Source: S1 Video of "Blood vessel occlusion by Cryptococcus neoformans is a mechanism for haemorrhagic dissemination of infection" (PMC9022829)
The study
The authors inject the fungal pathogen Cryptococcus neoformans into the bloodstream of zebrafish larvae, usually at 2 days post fertilisation, and image the living, anaesthetised animals to study how the fungus behaves in blood vessels and how infection spreads.

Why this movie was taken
It is part of the basic description of fungal cells located in small blood vessels. It is a single-panel transmitted light (grey) time lapse of cryptococcal cells within an intersegmental vessel of the trunk in a larva at 3 days post fertilisation. A red signal is overlaid; the caption does not say what it reports. It may be a blood vessel marker such as kdrl:mCherry, used elsewhere in the study, but this is unsure. The fungal strain, dose and fish line are not stated for this movie. Frames were captured every 5 min (11 frames); no clock is printed. Scale bar 20 µm.

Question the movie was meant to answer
What do cryptococcal cells located inside a small vessel do over time, individually and as a group?

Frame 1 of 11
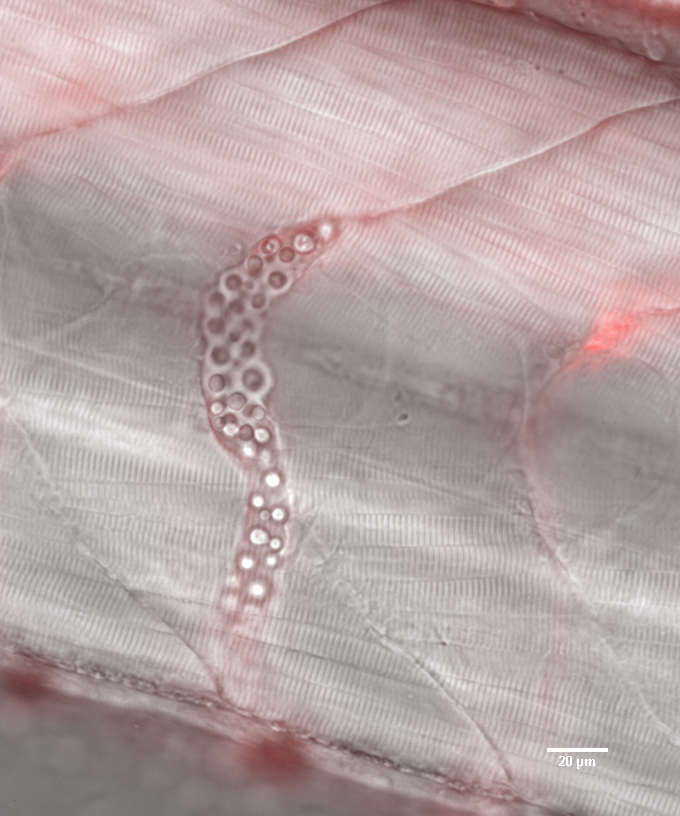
The fungal cells have packed a long stretch of one intersegmental vessel, one of the small vessels that run between the trunk muscle blocks and link the main axial vessels to the dorsal longitudinal vessel. Around it, striated muscle fibres end on the oblique myosepta, and the tissue looks intact. Normally such a vessel is an endothelial tube only several micrometres across, through which red cells pass nearly in single file. Here roughly forty round yeasts, most about 4–7 µm wide, lie two to three abreast where the vessel is widest, about 20–25 µm. The neighbouring vessel looks much thinner, about 5–10 µm, so the wall has probably been stretched, though no earlier frame shows this happening. The overlaid signal outlines the vessels, consistent with an endothelial marker, but its identity is unconfirmed.

Which end is which is not labelled. The column tapers about 40 µm from the horizontal myoseptum and runs more than 100 µm the other way, diving deeper toward the muscle edge, where blurred beads of signal lie in series. That asymmetry suggests the tapered end faces the aorta and the deep end faces the dorsal vessel.

Clear gaps separate many yeasts, probably their unstained polysaccharide capsules. Some small cells sit against larger ones, possibly buds on mothers, so the mass may have grown in place as well as by capture. One frame cannot show whether blood still flows.

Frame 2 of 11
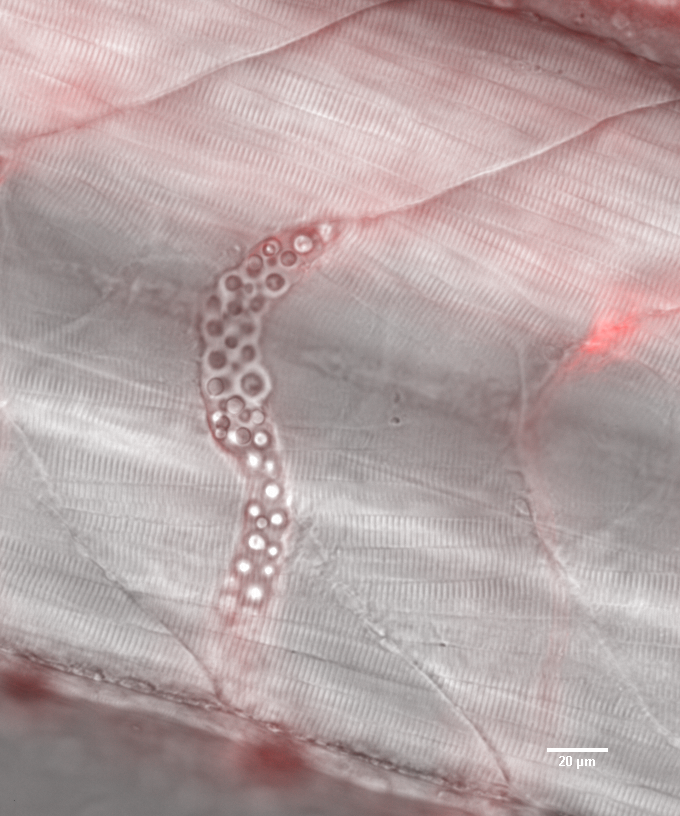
The plug holds, but the yeasts inside it are not locked together: in five minutes the middle of the column slips toward the deep end of the vessel, at the muscle edge, while both ends barely move. The cells at the tapered end keep their places, yeasts around the narrow neck slide about 3 µm, and those nearest the deep end move only about 0.5–1 µm. The muscle and myosepta shift only about half a micrometre together, so whole-fish drift does not explain this. The lower cells therefore crowd slightly closer, and a few small yeasts against the wall just above the neck change position or focal depth relative to each other.

A soft, deformable packing would behave this way, probably because capsules let the yeasts slide. Weak residual blood pressure or a change in the flexible vessel wall could push them, and two frames cannot separate steady creep from pulse-driven rocking. No yeast clearly leaves, arrives or completes a bud. Even in rich culture medium, buds emerge only about every 75 min (PMC5137879), so growth is an unlikely main cause. The vessel does not visibly widen.

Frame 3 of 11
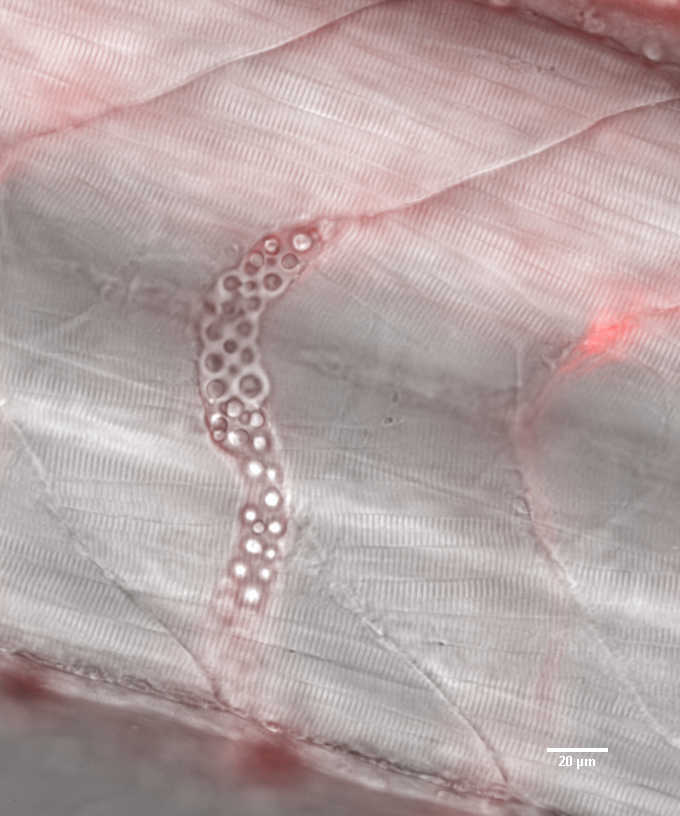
The yeast column keeps creeping toward its deep end, and still unevenly. Yeasts at and just below the neck slide another 3 µm, while those above the neck move about 1 µm, the lowest about 1 µm and the large one nearest the tapered end barely at all. The packing therefore loosens at the neck, where the gap below the last wide-segment cells grows, and tightens by roughly 2 µm over the stretch beneath it.

Two successive steps in the same direction make slow creep more likely than pulse-driven rocking, though snapshots five minutes apart cannot exclude rocking. The wide, crowded segment probably feeds cells through the neck only slowly, while the lowest yeasts resist, perhaps wedged or held against the wall. Weak pressure or wall relaxation could supply the push.

At the very tip of the tapered end, the outermost yeast fades almost out of view. It may have sunk out of focus or moved away, so that end is not wholly fixed. Several small bodies in the bend and above the neck also come into or out of view, most likely by shifting in depth. No bud is clearly seen forming, and the vessel keeps its width.

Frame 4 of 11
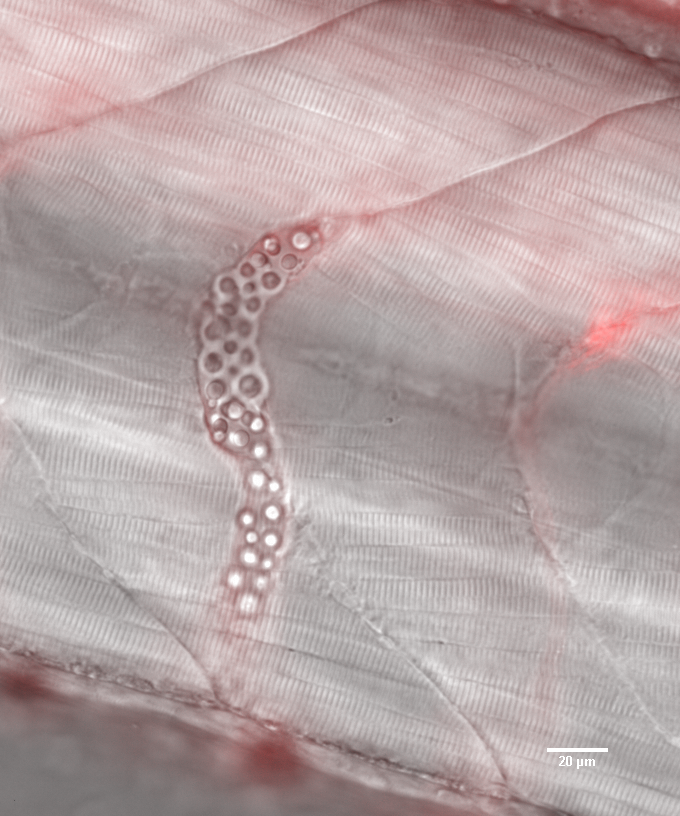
The lower end of the plug has now let go. The yeasts below the neck slide toward the deep end nearly as a train, most by 3–5 µm, and the lowest by about 3 µm compared with about 1 µm before. Any wedging or hold on the wall there was therefore weak or temporary.

Individual cells still slip past one another. One yeast below the neck advances only about 1.5 µm while its neighbour across the vessel moves over 4 µm and nearly draws level, and a small cell between them drops past. The wide segment above stays almost fixed apart from its lowest cells, so the gap at the neck hardly changes.

A third step in the same direction strengthens the case for creep, probably driven by weak pressure. Blood cells normally cross such vessels in seconds, so the movement of cells here is close to blocked, though plasma may still seep through. No yeast is seen to leave along the deep end, and no budding is evident.

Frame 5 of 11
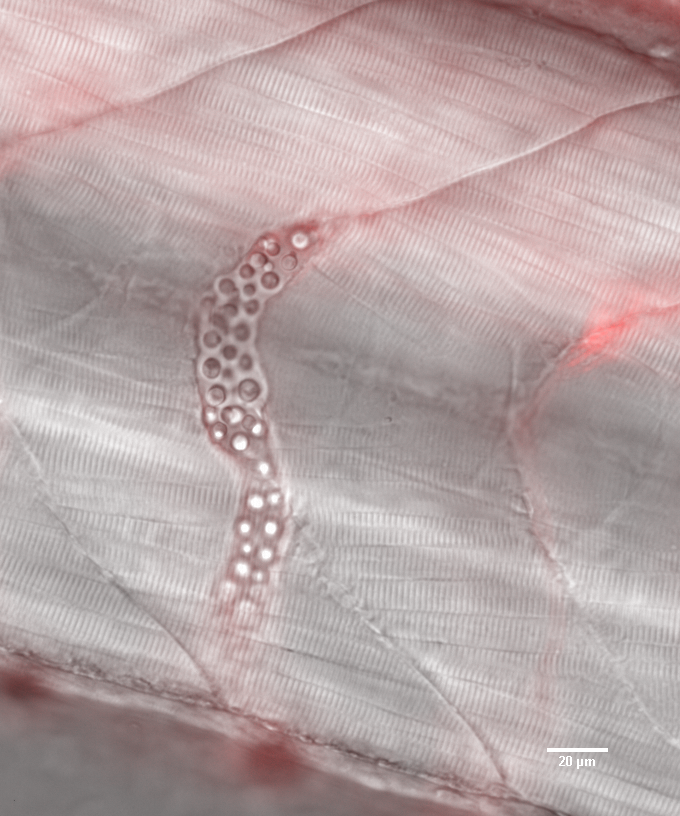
The column is now feeding through the neck and draining toward the deep end of the vessel. The last yeast at the lower edge of the wide segment slips about 5 µm into the narrowing alone, and the large cell ahead of it moves about 7 µm, overtaking its small neighbour against the far wall, which moves about 4 µm. Most yeasts farther down advance 3–5 µm, again as a loose train.

The lower half of the wide segment follows by roughly 1.5 µm, with some reshuffling higher up, while the large yeast at the tapered end stays put. Motion is therefore reaching farther up the column, as expected if cells leaving through the neck free space for those behind. Near the tapered end, a small dark body about 2 µm wide appears against the side of one yeast. It could be a bud or a small cell sliding out from behind.

The lowest yeasts blur, probably because the vessel dives and carries them deeper. The leading one shifts only about 1 µm along the vessel in view, so it is either slowing or moving in depth. A fourth step the same way favours sustained pressure or wall recoil over rocking, and no yeast clearly exits.

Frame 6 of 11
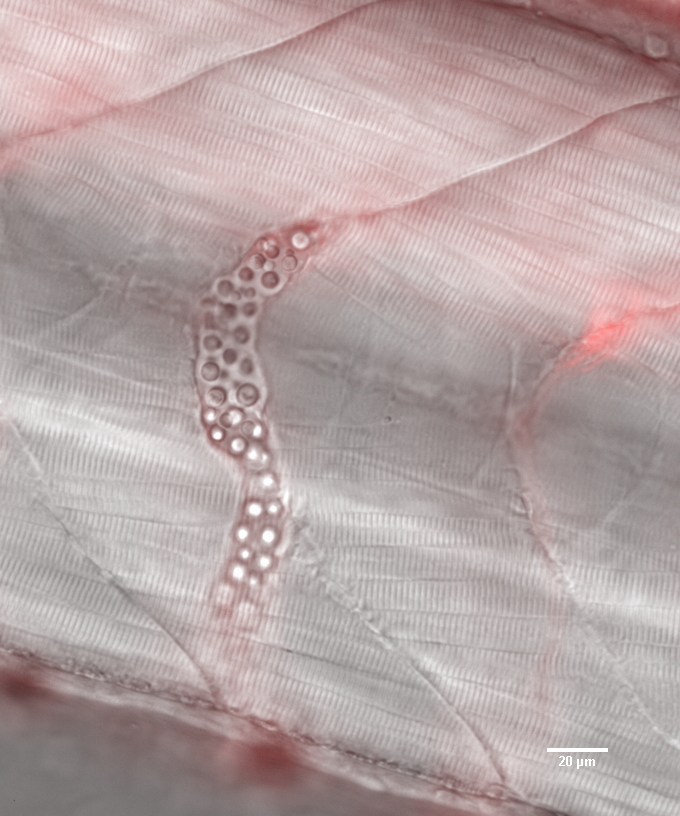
The column keeps draining through the neck, but more slowly, and it crowds again as it goes. The yeast already in the narrowing advances about 4 µm and the pair ahead of it about 2.5–3 µm. Most cells farther down move only 2–3 µm, and the lowest one visible moves less than 1 µm. Resistance has therefore probably risen again at the lower end, after the partial release two steps ago, although descent into deeper tissue could hide some of its movement.

A bright yeast with a small companion now fills the mouth of the neck, where none was distinct before. The wide segment's visible lower cells shift only about 1 µm, so this one most likely came from beneath them, suggesting that the yeasts are stacked in depth. The companion could be a bud or simply an adjacent cell.

The wide segment settles by about 1 µm while the yeasts near the tapered end hold. Slow, uneven creep under weak pressure still fits best; the vessel does not visibly narrow, which gives no support to wall recoil.

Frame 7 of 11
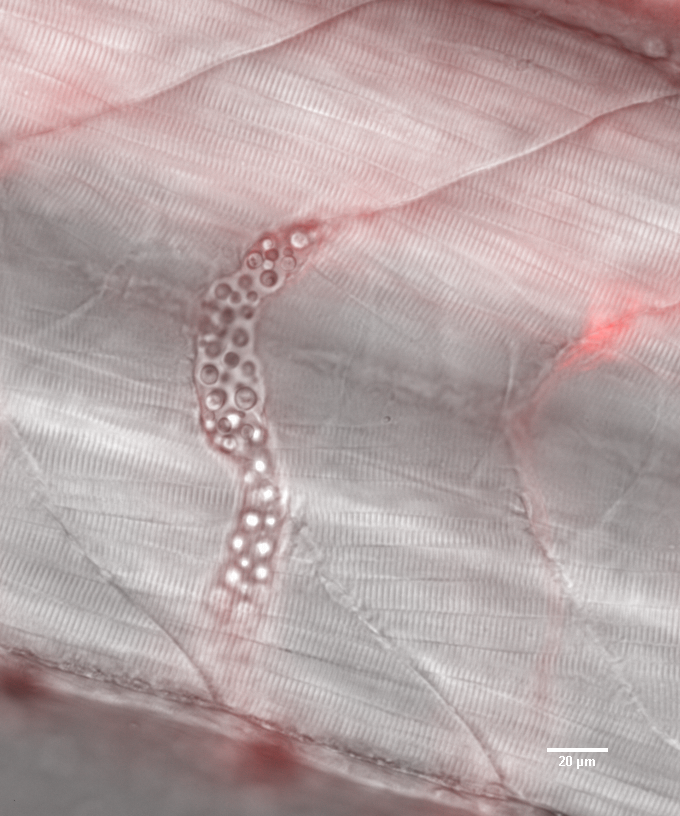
The column keeps feeding through the neck and picks up slightly, so the rise in resistance at the lower end was partial or short-lived. The yeast in the narrowing and the pair ahead of it each advance about 4 µm. Most cells farther down move 3–4 µm, but the deepest clearly focused ones move only about 1–3 µm, so cells still crowd there.

At the mouth of the neck, the bright yeast and small companion are replaced by two bodies about 5 µm apart, while the lower edge of the wide segment reshuffles and one distinct cell is lost from view there. Which cell became which is uncertain, but this weakens the idea of a mother and bud there and suggests separate yeasts entering the neck one after another.

The wide segment settles by about 1 µm, and one yeast along its wall drops about 2 µm, so rearrangement now reaches nearly the whole column, though the large yeast at the tapered end stays put. The small body against a yeast near that end now shows about 3 µm of its width, a fast change for bud growth alone. Weak, sustained pressure on a sliding pack still fits, with no clear exit from the vessel or change in its width.

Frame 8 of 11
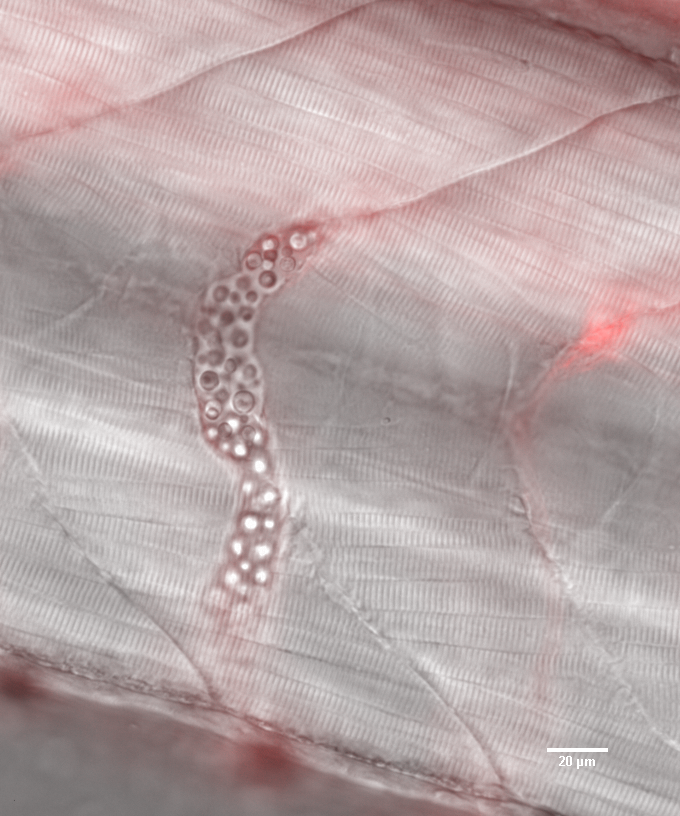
The draining column has almost stalled. Yeasts below the neck that slid 3–4 µm in the previous step now advance only about 1 µm, nearly in unison, and the leading ones barely move. Resistance at the lower end, or a weaker push, could explain this; crowding in the deeper, blurred stretch of vessel is one possibility. The recovery of the previous step was therefore brief.

The brake is not uniform. A bright yeast still sits at the mouth of the neck with no clear advance, while the smaller body ahead of it slips about 3 µm along the wall, widening the gap between them. In the wide segment, a yeast against the wall drops about 2–3 µm while its large neighbour moves about 1 µm, and bodies gather just above the neck. Local slipping thus continues behind a slow front, with the yeasts near the tapered end still in place. This stop-and-go creep is typical of a crowded pack near jamming. No exit or vessel widening is evident, and no bud can be confirmed.

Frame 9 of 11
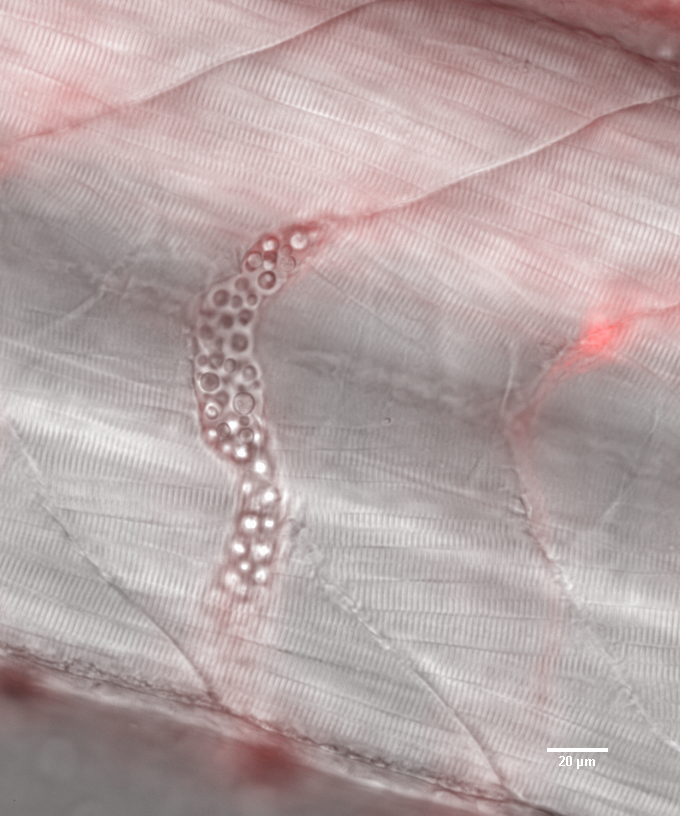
The draining column has now come to rest below the neck. The yeasts there and in the narrowing keep the same places and the same neighbours to within about 0.5 µm, so the slowdown of the previous step has become a near-complete stall.

The wide segment has not quite stopped. Several yeasts in its upper half, toward the tapered end, still settle by about 1 µm, but the large one above the neck and its neighbours move only about 0.2 µm, and the yeasts at the tapered end stay put. Arrest has therefore spread back from the outlet to the lower half of the wide segment, while cells behind it probably take up slack left by earlier sliding. A few small bodies there become more distinct, more likely from slight depth or focus changes than from budding.

A jam farther down, in the deeper stretch, would explain why the lower yeasts stop first, but loss of the driving pressure fits too. Until it restarts, the vessel is effectively plugged to cells. No yeast is seen to exit, and the vessel keeps its width.

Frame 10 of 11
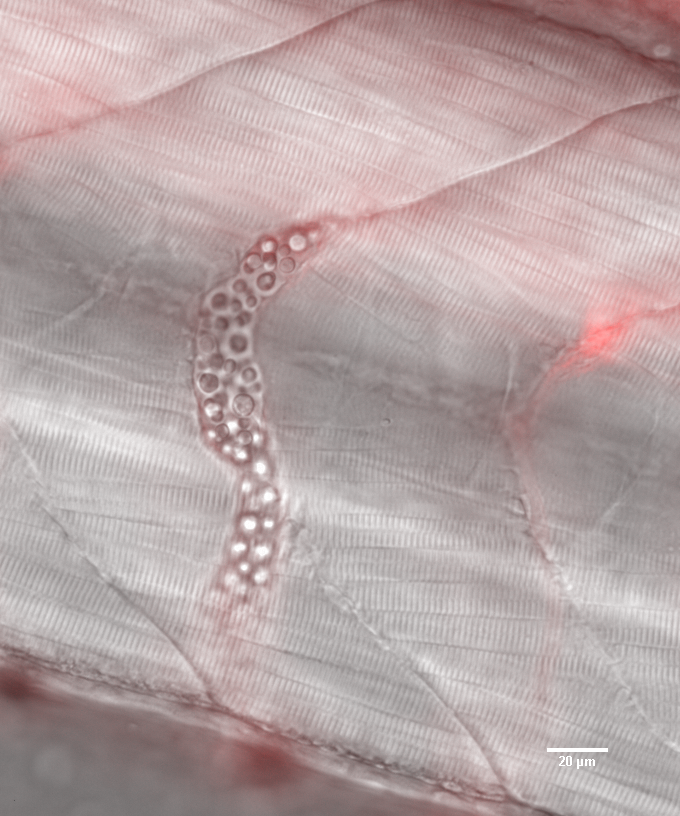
The jam below the neck holds for a second interval. Yeasts there keep their places and neighbours to within about 0.5 µm, so the stall is now sustained for ten minutes rather than a brief hesitation. The upper column still gives a little: most yeasts in the wide segment settle by only about 0.3–0.4 µm and one higher up by about 0.8 µm, and a pale one against the wall midway up seems to sit about 3 µm lower, though it may instead be a different cell coming into view. The small residual shifts above a stationary outlet fit a pack using up its last free space, with friction between yeasts and against the wall now probably balancing whatever weak push remains.

Several rings look sharper or fainter, but the surrounding muscle also changes contrast slightly, so a focal shift explains this better than budding or growth. No yeast is seen to exit and the vessel keeps its width. A downstream jam and lost driving pressure both remain possible.

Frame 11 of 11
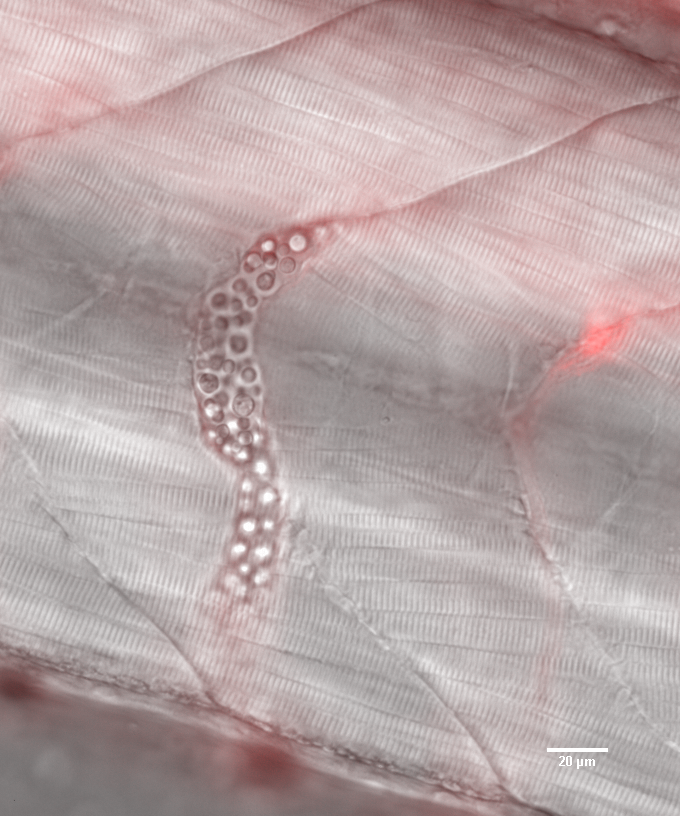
The jam now extends through almost the whole column. Yeasts below the neck hold their places for a third interval, mostly to within about 0.5 µm, and the wide segment, which was still settling, is also nearly still. The pack has probably used up its slack, so contact between yeasts and with the wall balances any remaining push.

At the tip of the tapered end, a small pale body lies about 2–3 µm farther along the vessel than the one seen before, and a second lies about 6 µm beyond it, clearer than the faint one there before. These could be cells shifting outward or coming into focus. The small body that appeared against a yeast near this end is now about 4 µm wide and a thin gap separates the two. A cell sliding out from behind fits this speed better than a bud, but a bud cannot be excluded.

Over 50 minutes, the yeasts stay together as a deformable plug: individuals slip past neighbours through the neck, the group creeps toward the deep end, then it arrests. None can be shown to escape or divide, and the vessel does not visibly widen. The movie therefore shows persistence and rearrangement of an occlusion, not how it formed or what stopped it.

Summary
Cryptococcal yeasts fill an intersegmental vessel as a soft plug, two to three cells abreast above a narrow neck and continuing below it into a stretch that dives deeper toward the muscle edge. From 0 to 30 min the plug creeps toward that deep end. Most yeasts just below the neck travel roughly 20–25 µm over the movie and a slower one about 15 µm, while a large yeast above it settles about 8 µm and the large yeast at the tapered end hardly moves. Cells from the wide segment slip into the neck one after another, and the leading yeasts blur as they descend. The column slows sharply by 35 min, is at rest below the neck by 40 min, and is nearly still throughout at 50 min. The vessel's long limb beyond the horizontal myoseptum suggests that the creep runs away from the aorta, toward the dorsal longitudinal vessel, but the ends are not labelled. Weak pressure acting on yeasts that slide past one another, perhaps on their capsules, would explain the creep. A jam farther down or loss of pressure would explain the arrest. Movement this slow means blood cells can barely pass, although flow was not measured directly.

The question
The movie answers partly. As a group, the yeasts persist as an occluding plug for 50 min, creeping together (frames 1–7), slowing (frame 8), then stalling (frames 9–11). Individually, they slip past neighbours, change partners and pass through the neck at different speeds (frames 4–7). No yeast is seen crossing the wall. One small body appears against a yeast near the tapered end at frame 5, enlarges from about 2 to 4 µm and stands apart by frame 11. It is a candidate bud, but more probably a cell sliding into view, given that buds emerge only about every 75 min even in rich medium (PMC5137879). Exit cannot be excluded at either end: the leading cells go out of focus, and the outermost yeast at the tapered tip fades from view over frames 1–5. Fifty minutes is too short to judge growth, and the movie starts after the plug formed, so it cannot separate clonal expansion from trapping of new arrivals.

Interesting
The packed vessel is about 20–25 µm across at its widest, far wider than its neighbour, yet its width stays steady while yeasts drain. The wall may have been stretched or remodelled earlier, or yeasts stacked in depth may refill the space. I am moderately sure of the width difference and unsure of the cause. Imaging a confirmed endothelial reporter from injection onward would test it.

The plug flows, stalls and settles like a crowded pack near jamming; the lower cells stop first and the arrest spreads back up the column. I am fairly sure of the motion, but less sure of the mechanism. Comparing acapsular mutants, and briefly stopping the heart while tracking yeasts in three dimensions, would separate capsule sliding from blood pressure.

Yeast size varies widely, from about 3 to 8 µm. This could reflect buds and mothers growing in place, or a mixed inoculum; focus also affects apparent size, so confidence is low. Injecting two differently coloured strains and following single plugs for hours would show whether each is clonal.

